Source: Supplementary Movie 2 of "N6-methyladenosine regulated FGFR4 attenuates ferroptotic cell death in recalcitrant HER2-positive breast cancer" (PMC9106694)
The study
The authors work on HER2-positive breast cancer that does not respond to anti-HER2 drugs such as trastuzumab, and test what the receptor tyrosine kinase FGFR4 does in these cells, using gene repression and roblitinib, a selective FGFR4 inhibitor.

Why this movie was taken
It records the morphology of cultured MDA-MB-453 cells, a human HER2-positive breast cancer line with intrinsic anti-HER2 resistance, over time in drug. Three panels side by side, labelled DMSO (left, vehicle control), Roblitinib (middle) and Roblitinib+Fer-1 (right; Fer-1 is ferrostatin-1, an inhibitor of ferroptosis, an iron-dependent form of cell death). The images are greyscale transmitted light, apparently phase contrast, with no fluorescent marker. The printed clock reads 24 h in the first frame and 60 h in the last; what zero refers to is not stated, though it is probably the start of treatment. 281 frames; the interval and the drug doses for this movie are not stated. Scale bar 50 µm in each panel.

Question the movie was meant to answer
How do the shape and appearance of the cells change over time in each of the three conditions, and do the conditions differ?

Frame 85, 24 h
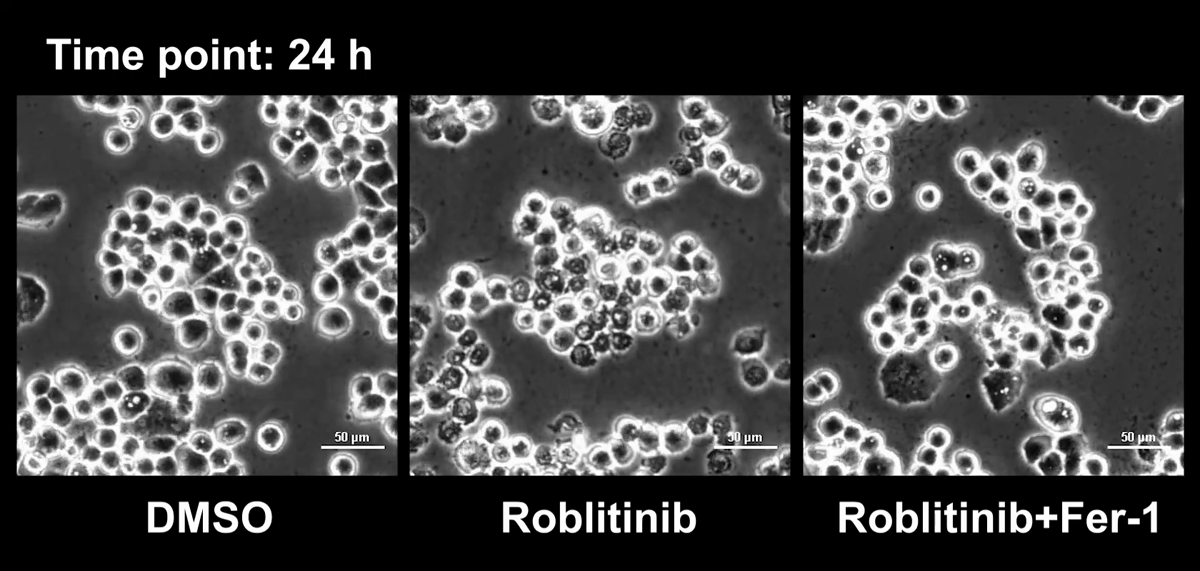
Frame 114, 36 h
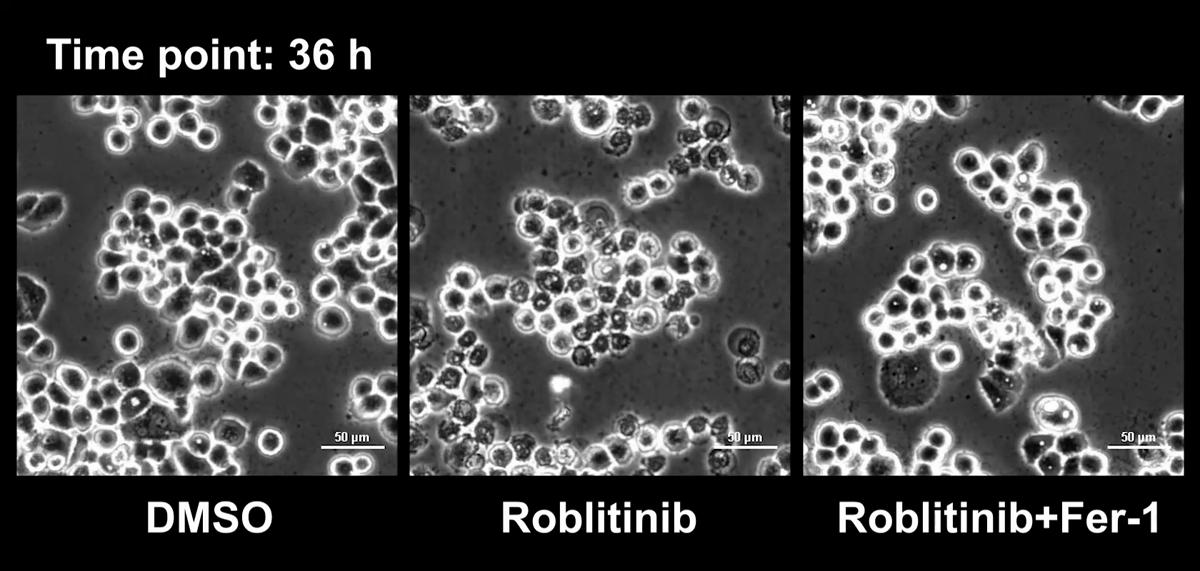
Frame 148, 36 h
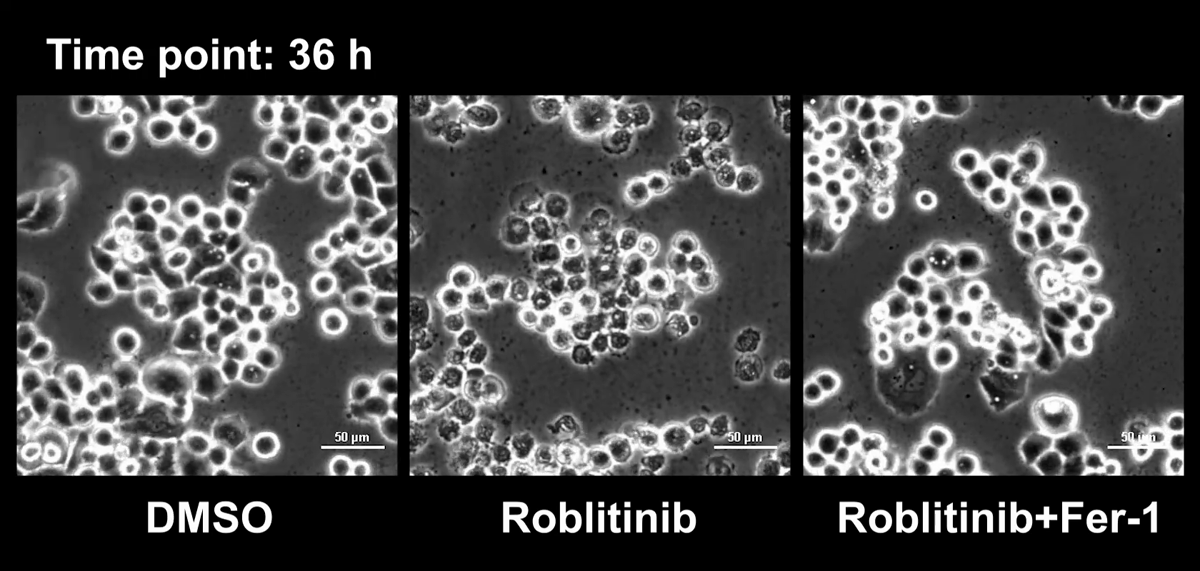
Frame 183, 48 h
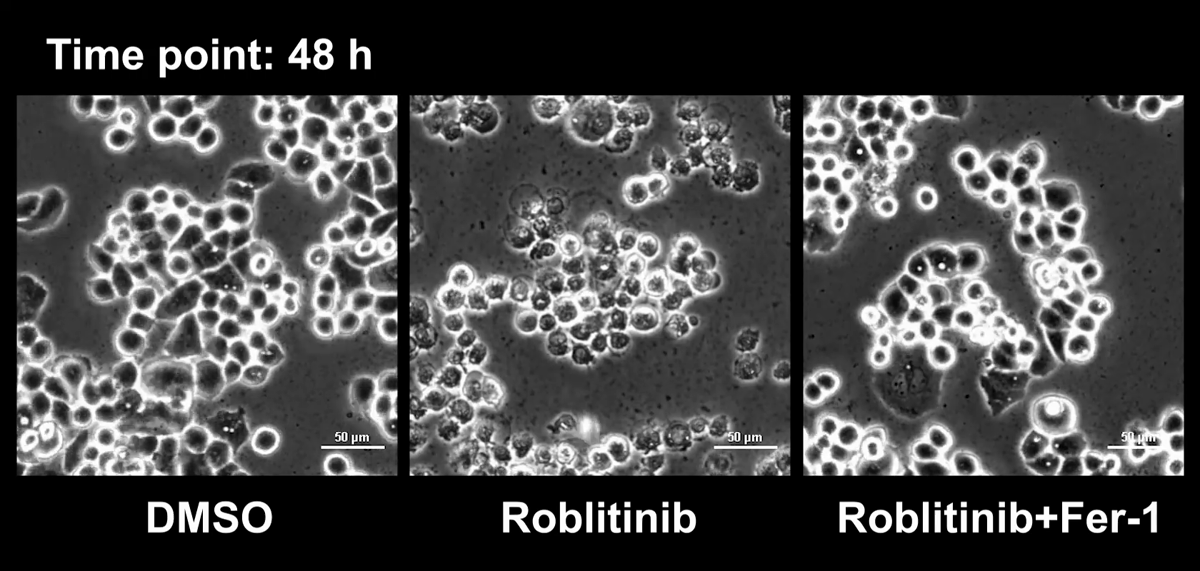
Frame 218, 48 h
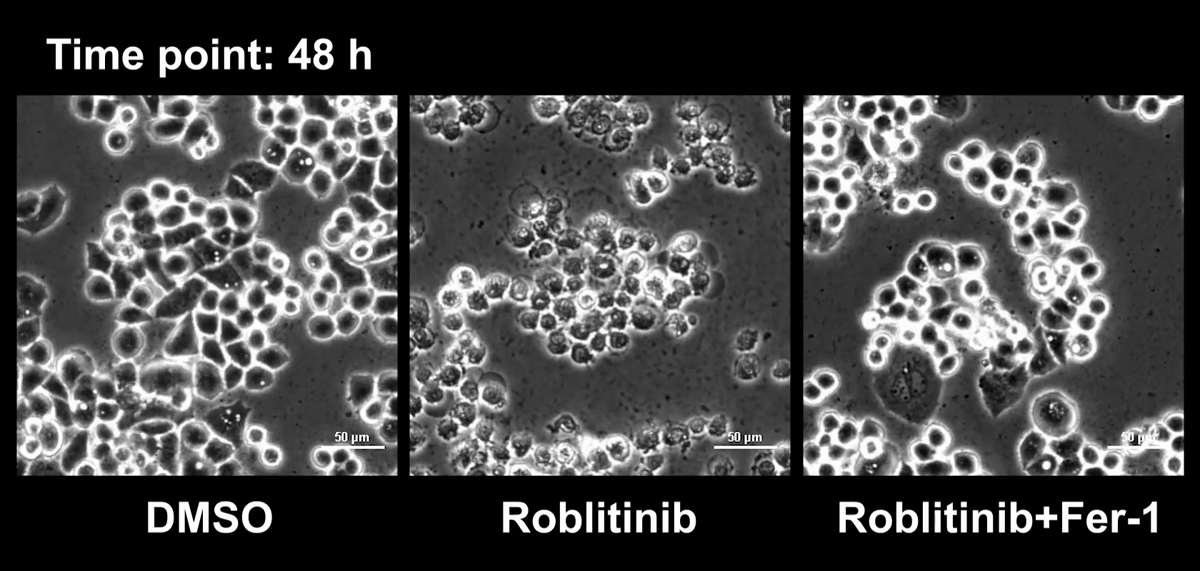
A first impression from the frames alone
Two cells become one, and the big inclusion later breaks into granules: possible cell-in-cell digestion under ferroptosis block. Seen: two touching cells, one with a bright inclusion, become one oval body (Note 3, before frame 85). The inclusion grows into a bright crescent-edged body (about frames 145-193), then breaks into many granules (about 201-217). The host remains a rimmed, broad cell to the end. If frames are evenly spaced (about 7.7 min, inferred from the clock), merger to breakdown takes roughly 15 h. Established: engulfed live cells in entosis are typically digested inside a vacuole over hours. Inference: this is cell engulfment followed by digestion rather than fusion plus a simple vacuole. If so, rescued cells could be lost or fed by a route ferrostatin-1 does not block. It is one event only.

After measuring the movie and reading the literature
Two touching cancer cells merge, probably not engulfment
In the rescued culture two touching breast cancer cells became one between two frames, which looks more like joining than like one eating the other, and the bright body inside was there before they merged.

What cannot be tested comes first. There is no membrane dye, nuclear label or lineage, so neither fusion nor engulfment can be proved from this movie.

The event itself is real. In the Roblitinib+Fer-1 panel two touching MDA-MB-453 cells keep separate rims from frame 1 to frame 78, about ten hours if frames are evenly spaced. In frame 79 they are a single oval cell. No splice, duplicated frame or drift jump falls there. The halo-bounded area is almost unchanged, about 1990 px before and 1910-1975 px just after, while the waist disappears and the outline rounds up.

This is not how engulfment usually looks. In entosis one cell sinks into another and stays visible inside a vacuole (established knowledge). Here the wall vanishes within one frame interval, the new outline encloses both cells, and no inner cell is seen. The bright body was not the swallowed partner: it was forming in the left cell by frames 24-30 and was round by frame 62. Its break-up is sudden and starts at frames 193-194; the largest bright patch falls from 304 px at frame 192 to 45 px at frame 200. One neighbour that engulfed nothing visible grew a droplet that broke up at about frames 232-240, so a vacuole that fragments is enough.

Four such mergers were found: this one, and three in DMSO. The clearest is in Movie 1, rSKBR3, where a neck opens and two cells become a sausage over frames 258-261. Two weaker ones are in Movie 4, frames 40-41 and 13-14. So neither drug nor ferrostatin-1 is needed, but these are not rates: some panels were not screened.

Points against my reading: two nuclei are never seen; the area does not shrink as two fusing spheres should, so flattening or overlap must be allowed; no merger was found in the other two Roblitinib+Fer-1 panels. Late regression of an incomplete division remains possible, as the pair predates the movie. An earlier, unseen engulfment could still explain the bright body. I favour cell-cell fusion at about 55%.

The source paper cites the movie only for morphology before death. The passages searched, Fig. 5, Supplementary Fig. 6 and the peer review file do not mention merging or engulfment. Rare spontaneous fusion of cancer cell pairs has been filmed before, at 0.2-0.4% in MGC-803 and MCF-7 (PMC6721694). This is a new example of a known kind. Two-colour membrane and nuclear labels, and counts per condition, would be needed before linking it to treatment.

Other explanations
(1) Late cytokinesis regression between sisters still bridged: about 15%. Not excluded, since the pair is already there in frame 1; needs at least 10 h of bridged life here. The Movie 1 DMSO pair was already separate at frame 1, about 33 h before merging. (2) Entosis or cannibalism with digestion (first reader's idea): about 12%. For: the body breaks up and the host survives and grows. Against: no gradual entry, no inner outline, and the body predates the event. A cell taken in BEFORE frame 1 could be the bright body; the movie cannot exclude that, but then the visible merger is not the engulfment. (3) One cell sliding over the other: about 15%. For: area conserved is also what partial overlap could give, and no nuclei are seen. Against: one step, a single union outline kept for 200 frames, no focus or drift step found. (4) Splice or compression artefact: excluded by checks, about 1%. (5) Remaining, unknown: about 2%. Drug or ferrostatin specificity is contradicted by the 3 DMSO events, though rates were not measured.

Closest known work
Nearest, opened by keyword: PMC6721694, live imaging of MGC-803 and MCF-7 cell pairs; spontaneous fusion about 0.2% and 0.4%, rising to 6.7% and 4.1% after heat shock; mean duration 46.9 min in MCF-7. Same: pairs of cancer cells fusing in time-lapse, also unstressed. Differs: cell lines and heat; visible wall loss here takes 1-3 frames. What is left as new: only 4 unlabelled examples in MDA-MB-453 and rSKBR3. PMC3534062 (opened): infers tumour cell fusion from 4-fold DNA content; other lines, no imaging in passages read. PMC13761059 (opened in part): says spontaneous fusion is too rare to quantify well in its epithelial and breast cancer lines. PMC7822940 (opened in part): entotic vacuoles cleared by fusion and fission; resembles the break-up, not the entry seen here. PMC8198754 and PMC5505699: abstracts only, spontaneous MSC/MDA-MB-231 fusion and mitotic entosis.

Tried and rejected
Step-change detector over Movie 2: the known event scores 4.22, rank about 50; about 130 events reviewed by eye were mostly rounding for division, daughters separating, cells moving, and death; no second convincing merger. Candidates in Movie 2 at frames 213, 220 and 74 were daughters spreading or moving cells. Movie 1 roblitinib+Fer-1 frame 88: wall still seen, rejected. The three DMSO mergers came from 62 candidates in Movie 1 and 82 in Movie 4. The Movie 4 events are weaker: cells are small in the image, in one the smaller partner was dimming beforehand, and in the other a third small cell later appears as a ring over or in the product. Droplet counter gave 0-2 per frame in every panel, too weak to compare conditions. The detector is not specific for mergers and cannot give a rate.

